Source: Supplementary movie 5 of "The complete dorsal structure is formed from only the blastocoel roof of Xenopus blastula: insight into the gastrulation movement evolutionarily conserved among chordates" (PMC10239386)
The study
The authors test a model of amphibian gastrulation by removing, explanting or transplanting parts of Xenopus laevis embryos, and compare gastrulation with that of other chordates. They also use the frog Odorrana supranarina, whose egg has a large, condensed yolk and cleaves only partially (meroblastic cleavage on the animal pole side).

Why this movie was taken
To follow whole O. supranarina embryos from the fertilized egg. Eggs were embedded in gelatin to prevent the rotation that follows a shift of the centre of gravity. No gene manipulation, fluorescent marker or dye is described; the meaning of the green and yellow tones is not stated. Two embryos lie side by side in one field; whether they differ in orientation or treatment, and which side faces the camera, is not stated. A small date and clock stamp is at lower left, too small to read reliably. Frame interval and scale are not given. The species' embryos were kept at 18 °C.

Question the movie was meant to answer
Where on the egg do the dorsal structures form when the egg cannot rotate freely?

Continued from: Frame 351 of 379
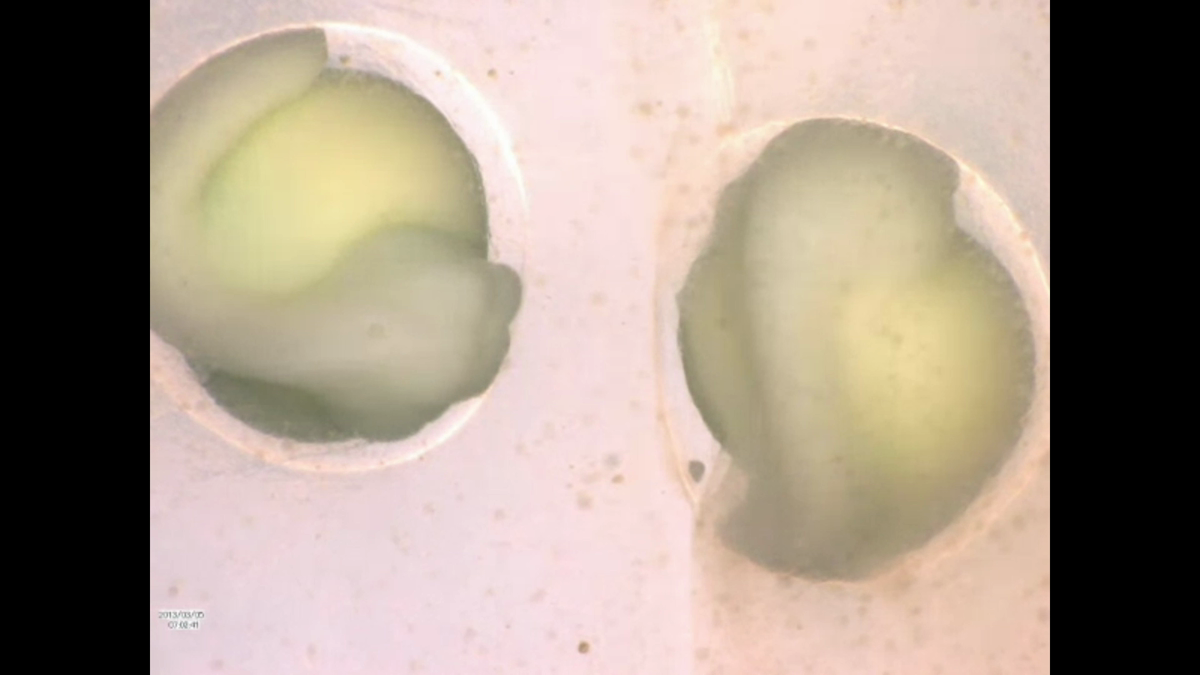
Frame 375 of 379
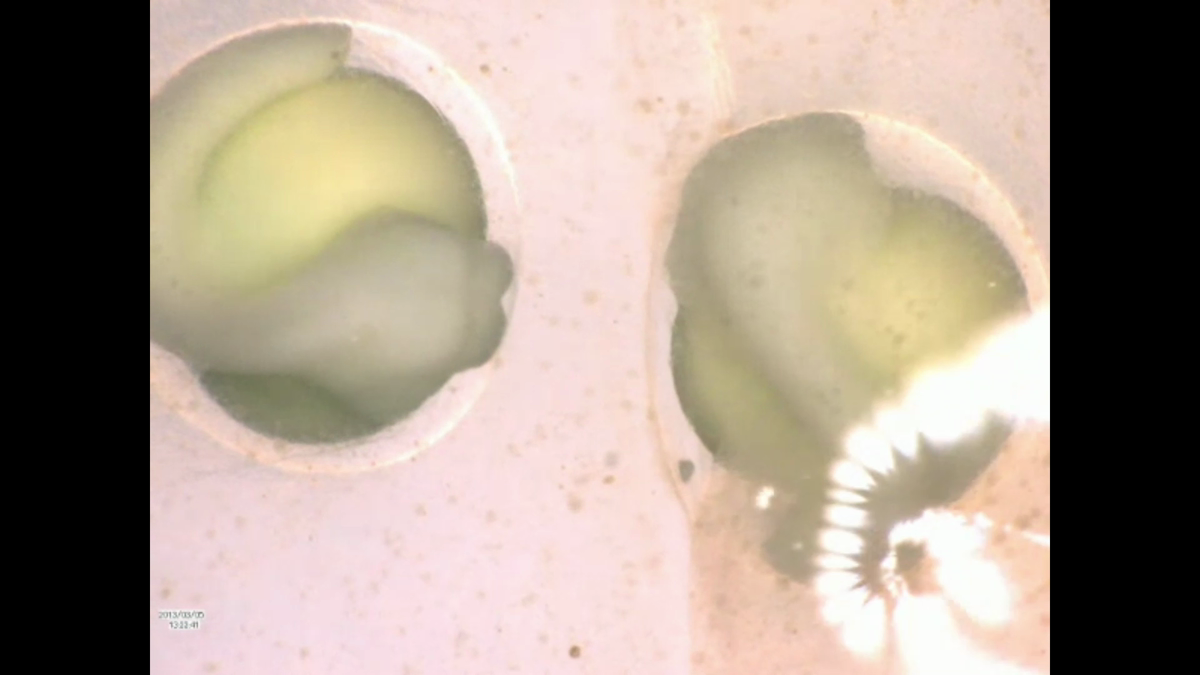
The right embryo is probably turning inside its envelope while both bodies keep elongating. Over roughly six hours twenty minutes by the clock, its axis tilts slowly, then swings faster late on. Both end clefts move in the same rotational sense and more yolk appears on one flank, so the body turns and perhaps rolls rather than simply bending. Many specks stay put as the axis passes beneath them, which places them in the envelope or gelatin.

In other frogs, epidermal cilia or early muscle can turn embryos at this stage; a shifting centre of gravity is also possible. The fast step comes as glare arrives, so fluid or gel movement may have contributed.

The left embryo's probable tail bud lengthens further over the yolk, and its knobbed end becomes more deeply notched, fitting continued outgrowth. Gelatin evidently does not prevent late turning within the envelope, so the right embryo's final axis position cannot be read directly as its original egg position.

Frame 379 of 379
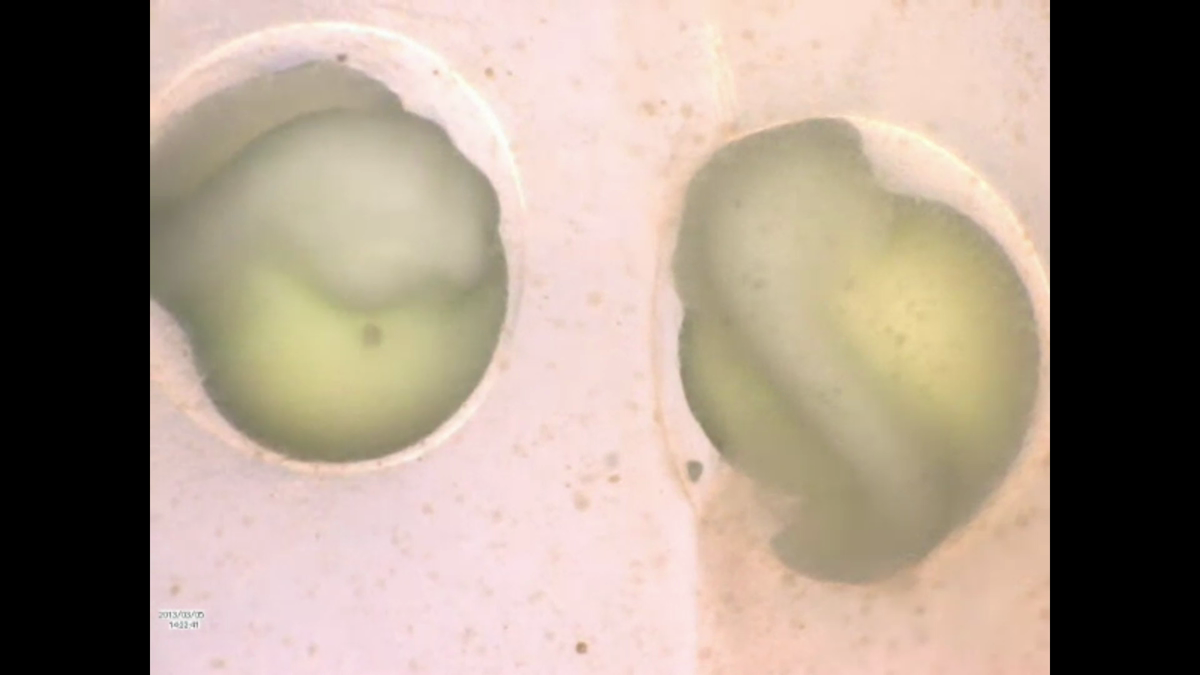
The left embryo is probably rolling inside its envelope. It holds still at first, then turns within roughly half an hour of an interval the clock puts at about an hour. Its broad, probable head end and the slim, probable tail move the same way: the tail passes mostly out of view while yolk from the opposite flank comes round, so this is not new growth. The dark spot now seen over that yolk did not travel with it; it stays where a spot lay over the body before the roll, so it belongs to the envelope or gelatin.

The right embryo keeps its orientation meanwhile, and the glare had already gone, so a shared disturbance is unlikely. Epidermal cilia, early muscle or a shifted centre of gravity are likelier. The clearing glare reveals its axis running between two ends raised off the yolk, confirming a long tailbud-like body.

Both embryos can now turn, so their final positions do not mark where dorsal formed. The best clue is still the left embryo's neural plate, which folded and closed across a face that had been mostly yolk, subject to undetected earlier turning.

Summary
Each embryo spreads a cell layer over its yolk, then builds a body axis along that yolk. The stamps give about 16 minutes per frame and 101 hours overall. By 13 hours, probable epiboly had reduced the left embryo's exposed yolk to a disc half its width; by 26 hours only a faint oval was left at the rim, and by about 34 hours it had closed or passed out of view. By 42 hours a pale, keyhole-shaped field, probably the neural plate, lay between darker flanks. Lines converged on its midline by 47 hours, and a slit at its wide end narrowed and sealed at about 52 hours, as neural folds do when they close last at the head. In other frogs, cell intercalation and apical constriction drive this; neither is resolved here. By 69–72 hours the axis stood out as a thick band beside yolk. From 72 to 93 hours the axes lengthened and their ends lifted off the yolk, as at tailbud stages. From 93 to 101 hours, first the right and then the left embryo turned inside its envelope.

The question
Probably over the originally vegetal, yolk-rich side, judging from the left embryo. Its face was mostly yolk at first (frames 1–50), the yolk margin swept across it toward one rim (frames 30–98), and the neural groove then formed and closed across the same face (frames 172–198). The seam runs at about the same angle as the margin's sweep (roughly 35–40°), with its narrow, tail end where the last yolk left view and its wide, head end on the side the margin came from. Gelatin-held embryos of other amphibians have also been reported to close the blastopore from the dorsal lip toward the ventral lip, so that the neural plate forms on the vegetal surface [PMC4402005].

Turning is the remaining doubt. Even closure plus a turn of some tens of degrees would move the disc in the same way, and the steady dark spot cannot exclude it, because it stays put during the final roll and so lies on the envelope. The right embryo's axis adds little, because it becomes clear only late.

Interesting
1. The left embryo's yolk margin advanced mainly from one side, with dark spots travelling just ahead of it (frames 24–90). These may be lip cells on the dorsal side, or yolk pigment carried by a turning embryo. Confidence is moderate. Dye marks on ectoderm and yolk, filmed from above and below, would separate these.

2. The head end of the left embryo's neural groove stayed open as a spindle while the trunk was already a fine seam, then sealed within a few frames (frames 184–198). I am fairly confident of neural closure, since the broad end later becomes the probable head. Timed sections, or *sox2* and *otx2* in situ hybridization, would confirm it.

3. The embryos turned late and at different times (frames 351–379), after gaps had opened between body and envelope. Cilia, muscle or a shifting centre of gravity could drive this. I am fairly confident of turning, not its cause. Faster filming with anaesthetic, cilia staining and different mounting tilts would test these.

